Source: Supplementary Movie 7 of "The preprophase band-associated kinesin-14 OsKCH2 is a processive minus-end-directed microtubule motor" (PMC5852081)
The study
The authors purify kinesins with a calponin homology domain (KCHs) from rice (Oryza sativa), made in E. coli, and test in vitro how they interact with microtubules and actin filaments. There are no cells in this movie.

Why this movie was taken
It applies the single-molecule motility assay to GFP-OsKCH1(292-744), a truncated OsKCH1 with the motor domain and its flanking predicted coiled-coils, for comparison with the equivalent OsKCH2 construct. Green: individual GFP-tagged motor molecules. Red: taxol-stabilised, HiLyte 647-labelled microtubules fixed to the coverslip; they are polarity-marked, with a dim body and a brighter plus end. The white arrowhead marks a microtubule plus end. The buffer contains 1 mM ATP and 25 mM KCl; room temperature. Single-panel TIRF microscopy, recorded continuously with 200 ms exposures for 1 min (260 frames; printed clock 00:00 to 01:00 min:sec). Scale bar 5 µm.

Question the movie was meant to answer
How do individual GFP-OsKCH1(292-744) molecules behave on single microtubules in the presence of ATP?

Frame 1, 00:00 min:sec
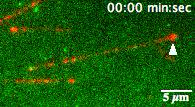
OsKCH1 is a rice kinesin-14, a family whose motors generally travel toward microtubule minus ends. This GFP-tagged truncation keeps the motor domain and its flanking predicted coiled-coils, which probably pair two motor heads, but lacks the calponin homology domain, so microtubule interaction is tested alone. Each head couples ATP hydrolysis to cycles of binding and release. In many kinesin-14s, such as Ncd, a lone dimer lets go after about one stroke, and only teams sustain movement. A processive dimer would keep one head attached through successive steps, and its GFP would glide along the track away from the marked plus end. Brief binding, diffusion or static attachment would point to other behaviours.

At the start, few motors occupy the tracks. The marked microtubule, its bright plus end at the arrowhead, runs more than 20 µm toward its far, presumably minus, end, where GFP signal overlaps the lattice and probably reports a bound motor. Most of its length carries no distinct GFP spot. Other GFP spots lie off this microtubule, perhaps stuck to the glass, and the diffuse GFP background is consistent with unbound motors in solution. A single frame cannot show whether the bound molecule arrived by walking or landed there directly.

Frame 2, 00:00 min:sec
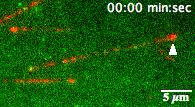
The motor at the presumed minus end of the marked microtubule stays bound while the clock still reads 00:00, so less than a second has passed. Its GFP signal holds the same place on the lattice, which means it has not let go at once. Such a short interval cannot separate a motor waiting at the track's end from one stuck there or paused between steps. No motor can be followed moving along the rest of this microtubule, where the faint patches of overlapping signal vary no more than the noise.

On the neighbouring microtubule nearest the clock's opposite corner, GFP now overlaps the lattice, possibly a newly landed motor, while a bright GFP spot beside that track has faded. A motor leaving the glass, bleaching or blinking could explain the fading. Nothing links the two spots as one molecule, and neither change yet shows directed stepping.

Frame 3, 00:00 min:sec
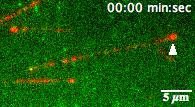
The motor at the presumed minus end of the marked microtubule keeps its hold, its GFP still on the same stretch of lattice. Still under a second into the recording, this adds a little to the evidence for stable attachment but does not tell a paused or end-held motor from one that cannot step. A second motor is probably bound too: about 6.5 µm from the plus end a weaker GFP signal has kept one place through all three exposures. It does not walk in that time.

On the upper of the neighbouring microtubules, the GFP overlap noted earlier is now hard to find. If it was a motor, it probably bound only briefly, as expected when a head releases after binding ATP, but bleaching or noise would look the same. Beside that track, a GFP spot is bright again close to where one had faded. That makes permanent bleaching less likely and favours a glass-stuck motor blinking, although a new arrival remains possible.

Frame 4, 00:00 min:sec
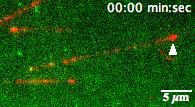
A second motor may just have landed on the marked microtubule. GFP now overlaps the lattice a little over 3 µm from the motor at the presumed minus end, where the previous frame showed mainly tubulin label. Its appearance within one or two exposures, with no spot approaching along the track, fits binding straight from solution: a head with ADP probably meets the lattice, releases its nucleotide and grips. If this molecule is processive, its GFP should next move toward the end-held motor; if it behaves like an Ncd dimer, it should vanish within a few frames. One frame of signal this weak could still be noise.

The end-held motor has not moved. Another GFP spot has appeared away from any microtubule, probably a motor touching the glass, which shows that arrivals are not confined to tracks. GFP overlap looks more even along the short microtubule below, but no discrete motor can be followed there.

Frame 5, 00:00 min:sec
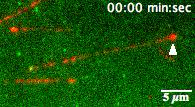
Two possible motors on the marked microtubule are no longer detectable. The lattice a little over 3 µm from the end-held motor, where GFP had just appeared, now shows mainly tubulin label, and no GFP spot has emerged beside it. Walking to the end can be discounted: covering 3 µm in under a second would far outpace known kinesin-14s, such as the moss motor KCHb at about 0.46 µm/s in cells (PMC8298521). A signal seen for one frame may have been noise. The weaker motor about 6.5 µm from the plus end is better supported: it held one place for close to a second and has now gone without a shift. Release after one or a few ATP cycles, as in a non-processive dimer, would explain this, though bleaching would look the same.

The end-held motor stays in place and its GFP stands out slightly more. A second motor joining it is possible, but fluctuation in emission or focus is enough to explain the change. Motors off the tracks largely persist, consistent with attachment to the glass. Directed stepping has still not been seen.

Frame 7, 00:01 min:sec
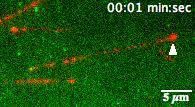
The motor at the presumed minus end of the marked microtubule has now held on for about a second and a half. In other kinesins, one ATP cycle on a microtubule typically takes well under a second, so with 1 mM ATP a single active dimer that releases after one stroke should probably have left. Its persistence suggests a motor retained at the track's end, a motor with an inactive head, several motors sharing the site, or attachment to the glass beside the tip. The GFP centre stays within about 0.05 µm, so walking faster than a few tens of nanometres per second is unlikely, although a motor already at the end has little lattice left to walk.

Its slight dimming is no larger than the flicker of the off-track motors, which also keep their places. No new motor has clearly landed on the lattice, and none travels along it, so binding to the tracks remains sparse.

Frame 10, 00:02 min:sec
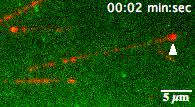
The motor at the presumed minus end of the marked microtubule has either let go or lost most of its fluorescence after nearly two seconds of binding. Its GFP drops to about half for one exposure and is almost gone in the next, leaving mostly tubulin label with perhaps a faint remnant. It never slides back along the lattice, and no spot emerges beside the tip. Release into solution is plausible and would argue against a permanently stuck motor. However, a dimer carries two GFPs, so the half-bright step would equally suit one bleaching before the other, several motors leaving in turn, or departure partway through an exposure.

Off the tracks, a motor that had sat on the glass for over a second has also disappeared while the one beside the upper microtubule persists, so GFP loss is not specific to the lattice. A new motor has appeared on bare glass below the marked microtubule, brightening in place as if captured from solution. No motor has yet moved directionally along a track.

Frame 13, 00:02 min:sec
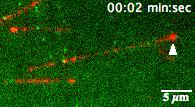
Two motors have probably landed on the marked microtubule. One sits about 6 µm from its presumed minus end, beside one of the brighter tubulin patches: GFP is absent there at first, then appears and strengthens in place over two exposures. The other is weaker and sits about 4.5 µm from the plus end, where GFP has overlapped the lattice since early in 00:02. With no spot approaching along the track, both suggest capture from solution. Both motors are now placed for a useful test: a processive dimer should carry its GFP toward the minus end, whereas a non-processive one should soon let go. A flickering motor nearly 2 µm to the side of the track has kept its place since the start, so it is probably on the glass and not the source of the first.

GFP also newly overlaps both upper microtubules, mainly in the latest exposure, too briefly to confirm binding. The minus-end motor's signal has not returned, which makes a short blink less likely but still leaves release or bleaching. The motor on bare glass has vanished after a brief stay. No directed stepping is visible yet.

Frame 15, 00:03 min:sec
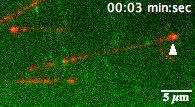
The motor that landed about 6 µm from the presumed minus end has dimmed but is probably still bound. Its GFP falls over two exposures to a fainter spot at the edge of the tubulin patch, with no shift along the lattice and no new spot farther toward the minus end. Loss of one of a dimer's two GFPs, or ordinary flicker, could explain the dimming. So far it has held still for close to a second. Slow walking cannot be ruled out over such a short stay: at about 0.1 µm/s it would cover only a tenth of a micrometre.

The weaker motor about 4.5 µm from the plus end also keeps its place, now for more than a second. In the latest exposure GFP overlaps the bright plus end as well, perhaps another motor. The GFP overlaps on the two upper microtubules have vanished, so they were either very short bindings or noise. Off the tracks, one motor near the upper microtubule disappears while its neighbour persists, so loss of GFP still cannot be equated with ATP-driven release. Directed stepping remains unseen.

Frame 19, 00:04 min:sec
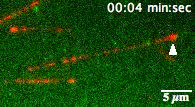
The motor about 6 µm from the presumed minus end has left the marked microtubule without walking. Its fainter GFP holds at the edge of the tubulin patch for most of another second, then is lost within about one exposure, leaving only tubulin label. Its total stay was a little over one and a half seconds, with no progressive shift toward the minus end. Stationary binding followed by abrupt loss fits a non-processive motor detaching, although bleaching of its last GFP would look the same, and the dwell is long for a single ATP cycle.

The weaker motor about 4.5 µm from the plus end is still in place after more than two seconds, and its GFP is a little clearer now. It too has not moved measurably, which makes it the better test of walking so far; a motor with an inactive head, or one caught on glass beside the track, would look similar. The GFP over the plus end lasted under a second and has gone. The remaining motor beside the upper microtubule stays put, consistent with attachment to the glass. No motor has yet walked.

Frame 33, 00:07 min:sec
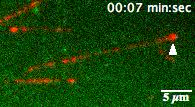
The motor about 4.5 µm from the plus end of the marked microtubule keeps its place for more than another second and is then lost late in 00:05. Its stay of about 3.7 s is the longest on this track so far. A motor walking at 0.1 to 0.2 µm/s would have covered about 0.4 to 0.7 µm, yet no clear shift is seen. That fits a motor that holds still and lets go, though its weak GFP limits the test and bleaching could end it.

Other visits are shorter. At 00:05 GFP marks the lattice about 8.5 µm from the plus end for a single exposure. Fainter spots then appear at about 9, 11.5 and 12.5 µm by 00:07. Linked, they would run toward the presumed minus end at about 2 µm/s, too fast for kinesin-14 stepping, with dark exposures between; separate landings, noise or a brief diffusive slide are likelier. GFP also touches the presumed minus end for one exposure at 00:06.

Meanwhile, the motor beside the upper microtubule and a flickering one above the marked track hold their positions throughout. Their persistence favours release over bleaching for the lattice losses, unless they are brighter clusters.

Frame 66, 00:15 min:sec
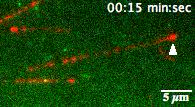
Motors continue to visit the tracks without travelling, and most visits are now very short. On the marked microtubule, GFP overlaps the lattice about 8 µm from the plus end for a single exposure at 00:09 and about 4 µm from the presumed minus end for another. A fainter signal nearly 3 µm from the plus end at 00:12 is close to noise. None leaves a trail of later positions toward the minus end, as a processive dimer would.

The short microtubule below gains a diffuse GFP signal at 00:10, then a point at 00:12 that lasts two exposures. A brighter point follows at 00:15, between about 0.3 and 0.9 µm from the 00:12 one, with little signal between them except a weak spot at 00:14. Two or more separate landings on the same part of the lattice explain this better than one motor held or walking there.

Off the tracks, a motor that appeared near this microtubule at 00:11 and the long-lived one above the marked track both stay put, consistent with sticking to glass. Beside the upper microtubule, a motor reappears where one had gone dark at 00:03, so long blinking, or a second capture at the same spot, is possible.

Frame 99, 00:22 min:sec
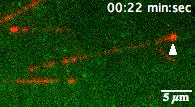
The motors still bind and let go without walking, on several tracks. On the short microtubule, the bright motor at 00:15 has lost its GFP within one or two exposures and no spot appears beside it. On the marked microtubule, a motor lands about 2 µm from the presumed minus end as 00:16 turns to 00:17 and is gone about half a second later. Another shows nearby at 00:19, again for about two exposures. Neither visit continues into a run toward the end.

At 00:19 a clear GFP point marks the middle of the short microtubule for one exposure; a weaker one near its far end the same second is close to noise. The horizontal microtubule above gains GFP at two places about 2 µm apart at 00:20, and neither clearly outlasts that second. These scattered, short signals fit separate captures from solution followed by release, with each motor perhaps completing one or a few ATP cycles.

The glass-associated motor above the marked track flickers but returns to the same position, so blinking can mimic release. Even so, landing sites change and no motor's GFP shifts progressively along a track, which still favours non-processive binding.

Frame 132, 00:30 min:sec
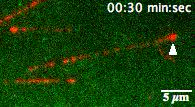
Landings become frequent, and each motor stays under about a second and a half. On the marked microtubule, a bright motor binds about 2.5 µm from the presumed minus end at 00:24 for about 0.7 s. A second holds about 8.5 µm from the plus end from 00:25 to 00:26. A third sits about 4.5 µm from that end from 00:26 into 00:27, where an earlier motor stayed until 00:05, and a fourth about 6.5 µm from it at 00:27. The fourth shifts by about 0.3 µm toward the plus end after its first exposure and then holds, which could be a brief diffusive slip; none walks toward the minus end. Joining the second to the fourth would need well over 1 µm/s toward the plus end, so separate captures fit better.

On the short microtubule, GFP marks nearly the same stretch at 00:25, 00:26 and 00:29, dark in between. This suggests repeated landings, or blinking, rather than a run.

The glass-associated motor near this microtubule holds still from 00:11 until it disappears at 00:27, and the long-lived one above the marked track has nearly faded by 00:30. Bleaching therefore contributes over many seconds, but the much shorter lattice stays still favour release.

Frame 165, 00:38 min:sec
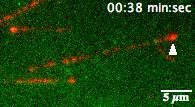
Motors keep visiting the marked microtubule without a detectable run. Single exposures or pairs of GFP appear about 10 µm from the plus end at 00:30, then about 3.5 µm from the presumed minus end at 00:31 and 4.5 µm from it at 00:35. The best-resolved stay is at 00:36: a motor binds about 2.5 µm from the minus end, at the site used at 00:24, and holds within about 0.1 µm for close to a second before it is lost. During that stay another motor shows for one exposure about 13 µm from the plus end. Two motors bound at once, far apart, cannot be one molecule running, so landing, holding and releasing fits.

On the horizontal microtubule, GFP stays weakly at one place for about two seconds until 00:36, again without a shift. At 00:37 to 00:38 weak GFP settles on the marked lattice about 3 µm from the plus end, perhaps a new landing.

Off the tracks, a motor holds one position from about 00:33 to 00:36 and then disappears abruptly, while another flickers in place between the marked and short microtubules. Since motors on glass can also vanish within seconds, bleaching remains possible for individual lattice losses.

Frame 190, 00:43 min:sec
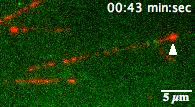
The motor about 3 µm from the marked plus end now gives the movie's best single test of walking, and it does not walk. Its weak GFP holds through 00:43, about six seconds from its arrival at 00:37, and its centre drifts no more than about 0.1 µm. At 0.1 to 0.2 µm/s, a processive dimer would have moved 0.6 to 1.2 µm toward the minus end. A tightly held or inactive motor, repeated binding at one site, or attachment to glass beside the track could explain so long a stay, so it says little about how quickly an ATP-cycling motor releases.

The usual short visit is seen on the short microtubule. Late in 00:38, GFP appears on the dim lattice about 1 µm from that microtubule's brighter, presumed plus, end; it lasts two exposures and is gone during 00:39. No GFP spot follows at the next positions along the lattice. This fits capture from solution and release after one or a few ATP cycles, though bleaching or a very short run could look the same.

The motor between the two microtubules still flickers weakly into 00:43, and the one beside the upper microtubule stays put. Walking remains unseen.

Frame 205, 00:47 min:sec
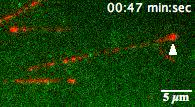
Two more motors probably landed on the marked microtubule, at sites that rule out one motor walking between them. Late in 00:46, a compact GFP spot sits on the lattice between tubulin patches, about 5 µm from the presumed minus end, where nothing stood out moments before. It is gone in the next exposure, so that motor stayed a fraction of a second. By then, at 00:47, a brighter GFP spot is on the lattice about 5 µm closer to the plus end. A single motor would have needed more than 5 µm/s in the direction opposite to that expected for a kinesin-14, so separate captures from solution are far likelier. The second motor is still bound, so its fate is open. A further short visit, about 10.5 µm from the plus end at 00:45, lasted about two exposures.

The weak motor about 3 µm from the plus end was lost at 00:44; after six seconds, bleaching or release could explain it. The motor beside the upper microtubule stays put on the glass and keeps its brightness, so focus and illumination have not changed enough to hide bound motors. No GFP spot shifts progressively along a track.

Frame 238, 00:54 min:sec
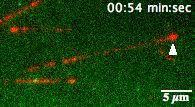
The motor that had just landed mid-lattice on the marked microtubule did not walk. Its GFP is gone from that site by 00:48, after about 0.7 s, with no spot farther toward the presumed minus end, so its fate now matches the other short stays. Further motors touch this track at 00:47 about 3 µm from the minus end, at 00:48 about 5.5 µm from the plus end, and at 00:50 beside the bright tubulin patches, each for only one or two exposures. Stays this short may be release after a single ATP cycle, or encounters too weak to count as a stroke.

On the short microtubule, a motor has landed by 00:54: GFP marks one compact point about 6 µm from the brighter end for two exposures, where none stood out at 00:53. A fainter overlap about 2 µm away at 00:47 left no trail of intermediate positions, so direct capture from solution fits better than a run. Its release has not yet been seen.

Beside the upper microtubule, the glass-held motor keeps one position and brightness throughout, while motors on the lattice come and go. Bleaching alone therefore does not easily explain the short stays, and sparse, stationary binding still favours a non-processive motor.

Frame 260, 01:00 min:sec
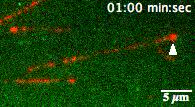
The motors end the minute as they began, probably binding, holding still and letting go. The motor on the short microtubule loses its GFP by 00:55, after about half a second, with no spot farther along. On the marked microtubule, one motor binds about 15.5 µm from the plus end at 00:56 for two or three exposures. Another holds one place about 7 µm from that end for close to a second across 00:56 and 00:57, and a weaker one shows about 14 µm from it across 00:58 and 00:59. Joining the first two would require many µm/s toward the plus end, against the direction expected of a kinesin-14, so separate landings fit better. A motor also touches the short microtubule at 00:58, again for two exposures.

A motor on the glass brightens at 00:57 where a faint spot already sat at 00:54, then flickers in place through 01:00, consistent with a stuck molecule.

Across the minute, no motor visibly walks. OsKCH1(292-744) therefore probably behaves as a non-processive motor: single molecules bind briefly and release, and sustained movement would presumably need teams. Bleaching, weak signals and steps too small to resolve in such short stays limit that conclusion.

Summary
OsKCH1 is a rice kinesin-14. Its motor heads probably pair through the flanking coiled-coils and use ATP to bind and release microtubules. A processive dimer would keep one head attached and carry its GFP away from the marked plus end. Here motors land, hold still and disappear. At 00:00 GFP marks the presumed minus end of the marked microtubule, stays nearly two seconds and is lost by 00:02. At 00:02 two motors bind: one about 6 µm from that end, lost by 00:04, and one about 4.5 µm from the plus end, lost late in 00:05; neither shifts clearly. Landings then recur on all four microtubules, often at 00:24 to 00:29, and again at 00:36, 00:47, 00:54 and 00:56 to 00:59. About 70 are detectable in the minute. Roughly three quarters last half a second or less and nine in ten a second or less. The longest lasts about six seconds, near the plus end, from 00:37 to 00:43. Motors on the glass also stay put and flicker; several persist for 15 s or more, which favours release over bleaching for most lattice losses.

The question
Individual GFP-OsKCH1(292-744) molecules bind microtubules briefly, without visible directional movement, and then release, which is non-processive behaviour. The strongest evidence is the long stays: over two to six seconds their GFP drifts by no clear amount, whereas the longer construct OsKCH2(289-767), in the same study's companion movie, runs for micrometres at about 0.07 to 0.2 µm/s. The short stays test walking less well, since at that speed a motor would move only about 0.1 µm in a second. The landings at 00:24 to 00:27, 00:36 and 00:46 to 00:47 leave no trail toward the minus end. One faint series at 00:05 to 00:07 lies progressively nearer that end, but at about 2 µm/s with dark gaps it is unlikely to be stepping. Single-exposure visits could be encounters or releases, and bleaching can imitate release in individual cases. This movie does not show teams at work; in the companion gliding assay, surface-bound OsKCH1(292-744) moves microtubules plus end first at about 0.08 µm/s, so the construct is an active minus-end-directed motor in groups.

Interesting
First, stay lengths vary. Most are half a second or less, but a few last two to six seconds. This could mean inactive heads, clusters, rebinding or glass attachment beside the track. For comparison, yeast Kar3 with ADP stays about 0.6 s while diffusing (PMC4338441). Confidence that the long stays are a separate class is low. Dwell-time distributions across ATP, ADP and AMP-PNP, with bleaching-step counts, would test it.

Second, some sites are used repeatedly: about 2.5 µm from the marked minus end at 00:24 and 00:36, about 4.5 µm from the plus end at 00:02 and 00:26, and one stretch of the short microtubule at 00:25, 00:26 and 00:29. Lattice defects could favour capture, but with this many landings the number of close pairs is within what random placement would give, so confidence is low. Mapping many more landings against randomised positions would test it.

Third, a motor occupied the presumed minus end at the start, and GFP touched that end again for one exposure each at 00:06 and 00:32. End retention is possible, but one early stay, whose arrival was not recorded, is weak evidence, so confidence is very low. Comparing dwell times at both ends and along the lattice of many polarity-marked microtubules would test it.

